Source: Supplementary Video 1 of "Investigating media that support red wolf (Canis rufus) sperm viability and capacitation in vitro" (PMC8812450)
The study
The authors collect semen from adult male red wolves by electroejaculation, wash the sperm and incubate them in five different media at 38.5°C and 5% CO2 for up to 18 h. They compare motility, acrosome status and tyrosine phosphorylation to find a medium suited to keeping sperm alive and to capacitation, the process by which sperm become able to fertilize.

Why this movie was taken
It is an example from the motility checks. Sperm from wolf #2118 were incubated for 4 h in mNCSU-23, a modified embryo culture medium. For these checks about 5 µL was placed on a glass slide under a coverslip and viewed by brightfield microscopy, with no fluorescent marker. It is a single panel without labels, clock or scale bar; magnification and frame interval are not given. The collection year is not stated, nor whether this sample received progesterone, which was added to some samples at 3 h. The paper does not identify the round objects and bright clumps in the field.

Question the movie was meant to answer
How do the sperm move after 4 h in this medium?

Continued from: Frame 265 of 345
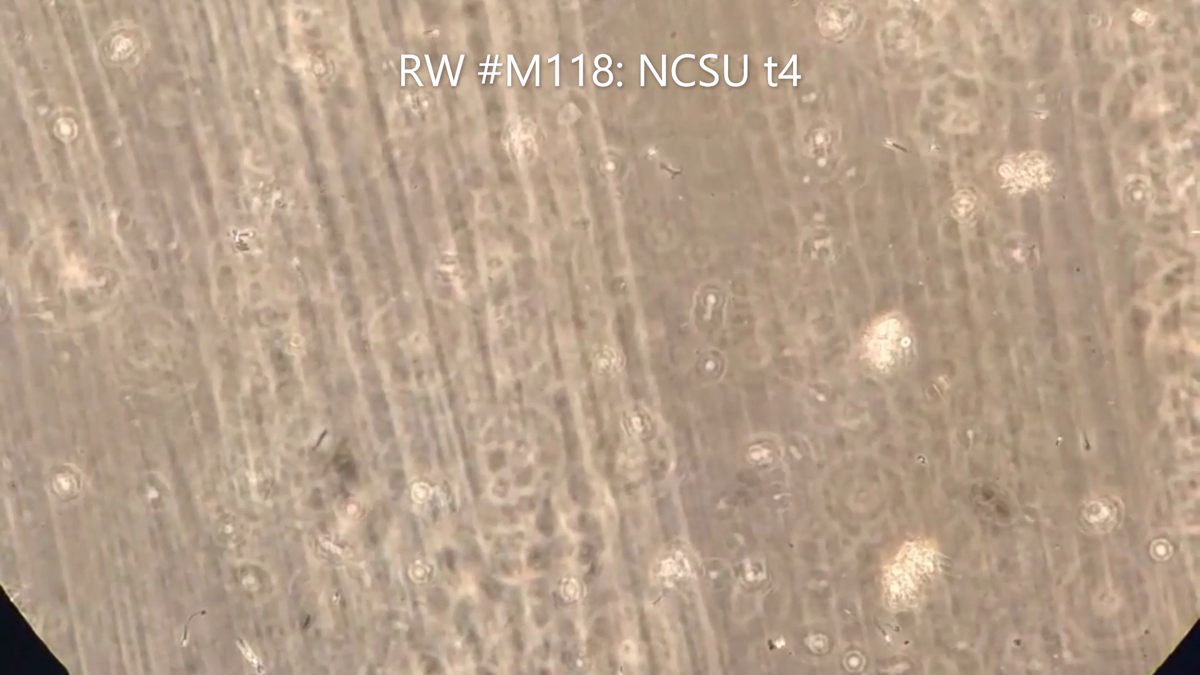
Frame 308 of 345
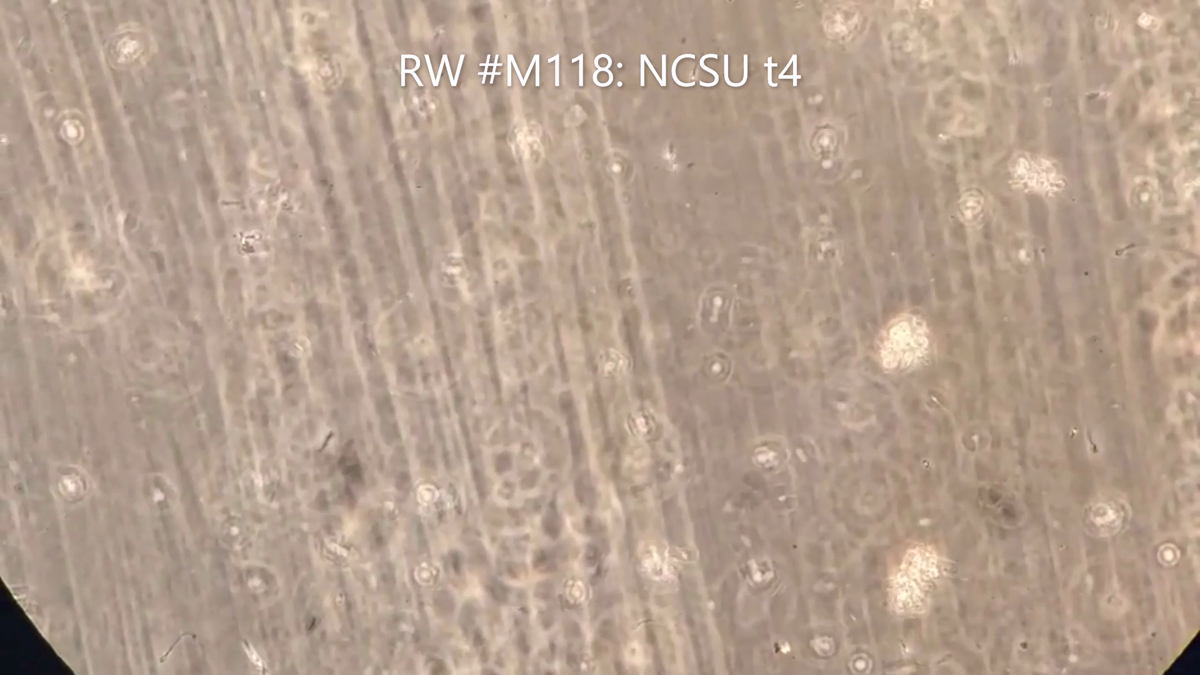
Sperm still turn their beat into net travel, well beyond the slight drift shared by the whole field. Near the right edge, a sperm that comes into view advances between one and two visible lengths, its head leading. The blurred bright oval moves on from the right-hand ringed body to lie above the lower clump, by three to four lengths; it is probably a head swimming at another depth, though no tail is visible.

The hooked sperm at lower left advances by less than one length toward the field edge. Its tail curves first one way and then the other, but the dark knob stays on it, which makes a lasting tail defect or retained droplet likelier than a passing hyperactivated bend. The slow sperm below the middle clump creeps about half a length, and the straight-tailed cell rocks around its head.

At the small clump, the sperm that had emerged from the lower edge pulls clear and swims off. The clump nevertheless continues away from its ringed neighbour, so other attached sperm are probably pulling it. The middle clump carries the small ringed body at its margin along until that body disappears late on, so the two are probably attached.

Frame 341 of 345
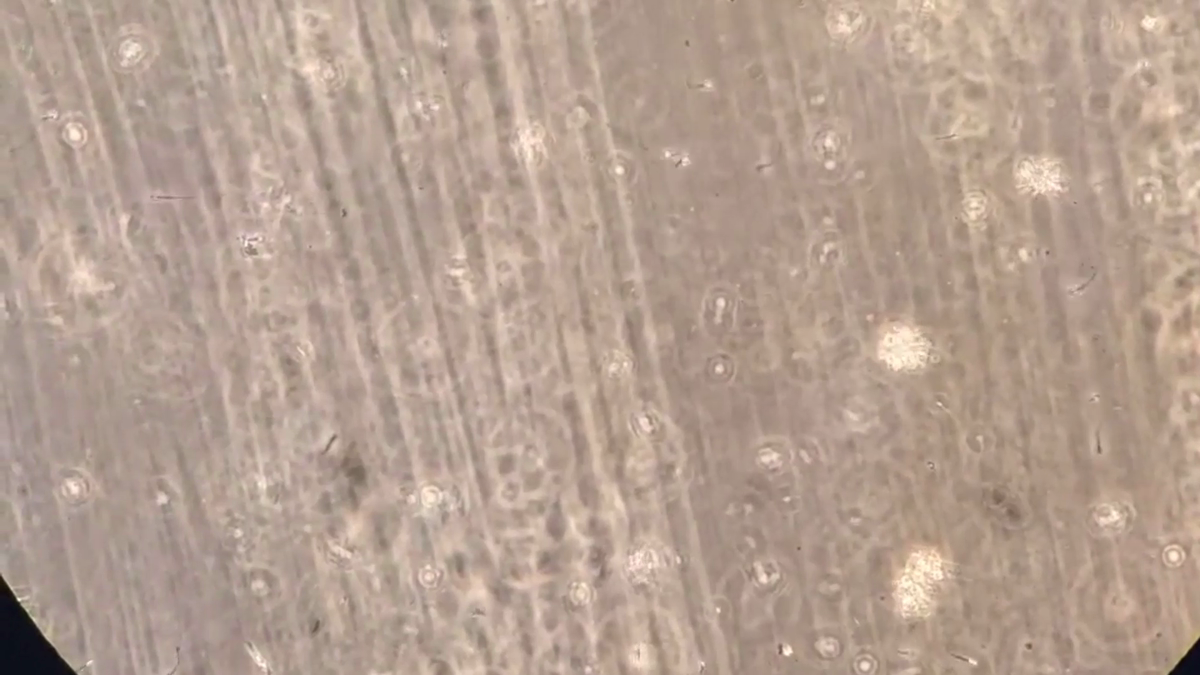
At the end of the record, many of the visibly moving sperm still convert their beat into travel, while a few only turn or rock in place. Near the right edge, the late arrival noted before moves inward by about two visible lengths, then shows a forked tail. That could be a fast stroke smeared by the exposure or two cells overlapping. The deep-lying bright oval keeps to its line, moving a further two lengths past the top of the lower clump.

The small clump keeps drawing away from its ringed neighbour, while the middle clump rounds up and its small ringed body reappears at the same margin. That body was therefore hidden, not detached, which supports attachment and perhaps a turn of the whole clump.

The straight-tailed cell comes upright around its fixed head, the knot near the top still turns at one spot, and the rod-like cell only shares the field's slight drift. So after 4 h motility persists but is uneven, ranging from tethered beating to slow, yawing progression. Because no complete tail waveform was resolved, hyperactivation is neither shown nor excluded.

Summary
Dynein motors, fuelled by ATP, slide flagellar microtubules to bend the sperm tail. Bends that balance over time push the cell forward; a head held on glass turns the same stroke into pivoting. After 4 h in mNCSU-23, this red wolf sample does both, but many of the sperm that beat also travel. By frame 44, several had swum head first past stationary neighbours. Three near the middle clump and one toward the left then kept gaining ground through frames 87-169 while their headings rocked, including frames 106-128, where single frames show mostly swinging. Their different directions rule out flow. Travelling heads often flashed, which suggests rolling. One straight-tailed cell instead kept its head fixed and dark and rocked its tail about every third frame throughout, as a tethered live cell would. A rod-like cell stayed inert, probably dead or stuck. By frame 265 the clumps were moving independently, and by frame 308 a sperm had pulled clear of one. Changing focus and shadow hid some cells near frames 107-118 and 171-177.

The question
The movie answers partly. After 4 h, motility persists but is uneven. The better swimmers gain one visible length (head plus dark front part of the tail) in roughly 15 frames, with rocking headings; one sperm with a dark knob on its tail takes about three times as long; a few cells only pivot, and some look immotile. In frames 308-341 more than ten sperm still travel. Whole tail waveforms are unresolved, so hyperactivation is neither shown nor excluded, and motility alone cannot establish capacitation. Without scale, frame interval, time-zero sample or other media, I cannot give speed, percentage motile, or an effect of mNCSU-23.

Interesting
First, the small clump travelled about four visible lengths away from its ringed neighbour between frames 108 and 341, while the middle clump shifted back and forth. A sperm emerged from the small clump near frame 218 and swam off by frame 308, yet the clump kept moving, so several attached, beating sperm probably drive it; I am fairly confident that live sperm contact it, moderately that they move it. High-magnification imaging with DNA and viability dyes, repeated after stopping motility, would test this.

Second, the straight-tailed cell's regular rocking around one head position, without head flashes, contrasts with free neighbours that flash. In mouse, tethering at the head prevents rolling (PMC4354980). I am confident of tethering but not of its cause. Coated slides or deeper chambers should free such cells if the glass is responsible, and faster recording would give the true beat rate.

Third, a knot of two or three sperm near the top turned at one spot from frame 1, often with bodies radiating from a bright centre, and one sperm drew away from it in frames 150-177. It may be head-to-head agglutination, as in cattle (PMC7463926); my confidence is moderate. High-speed imaging with a membrane dye would show where the cells touch and how long they stay joined.

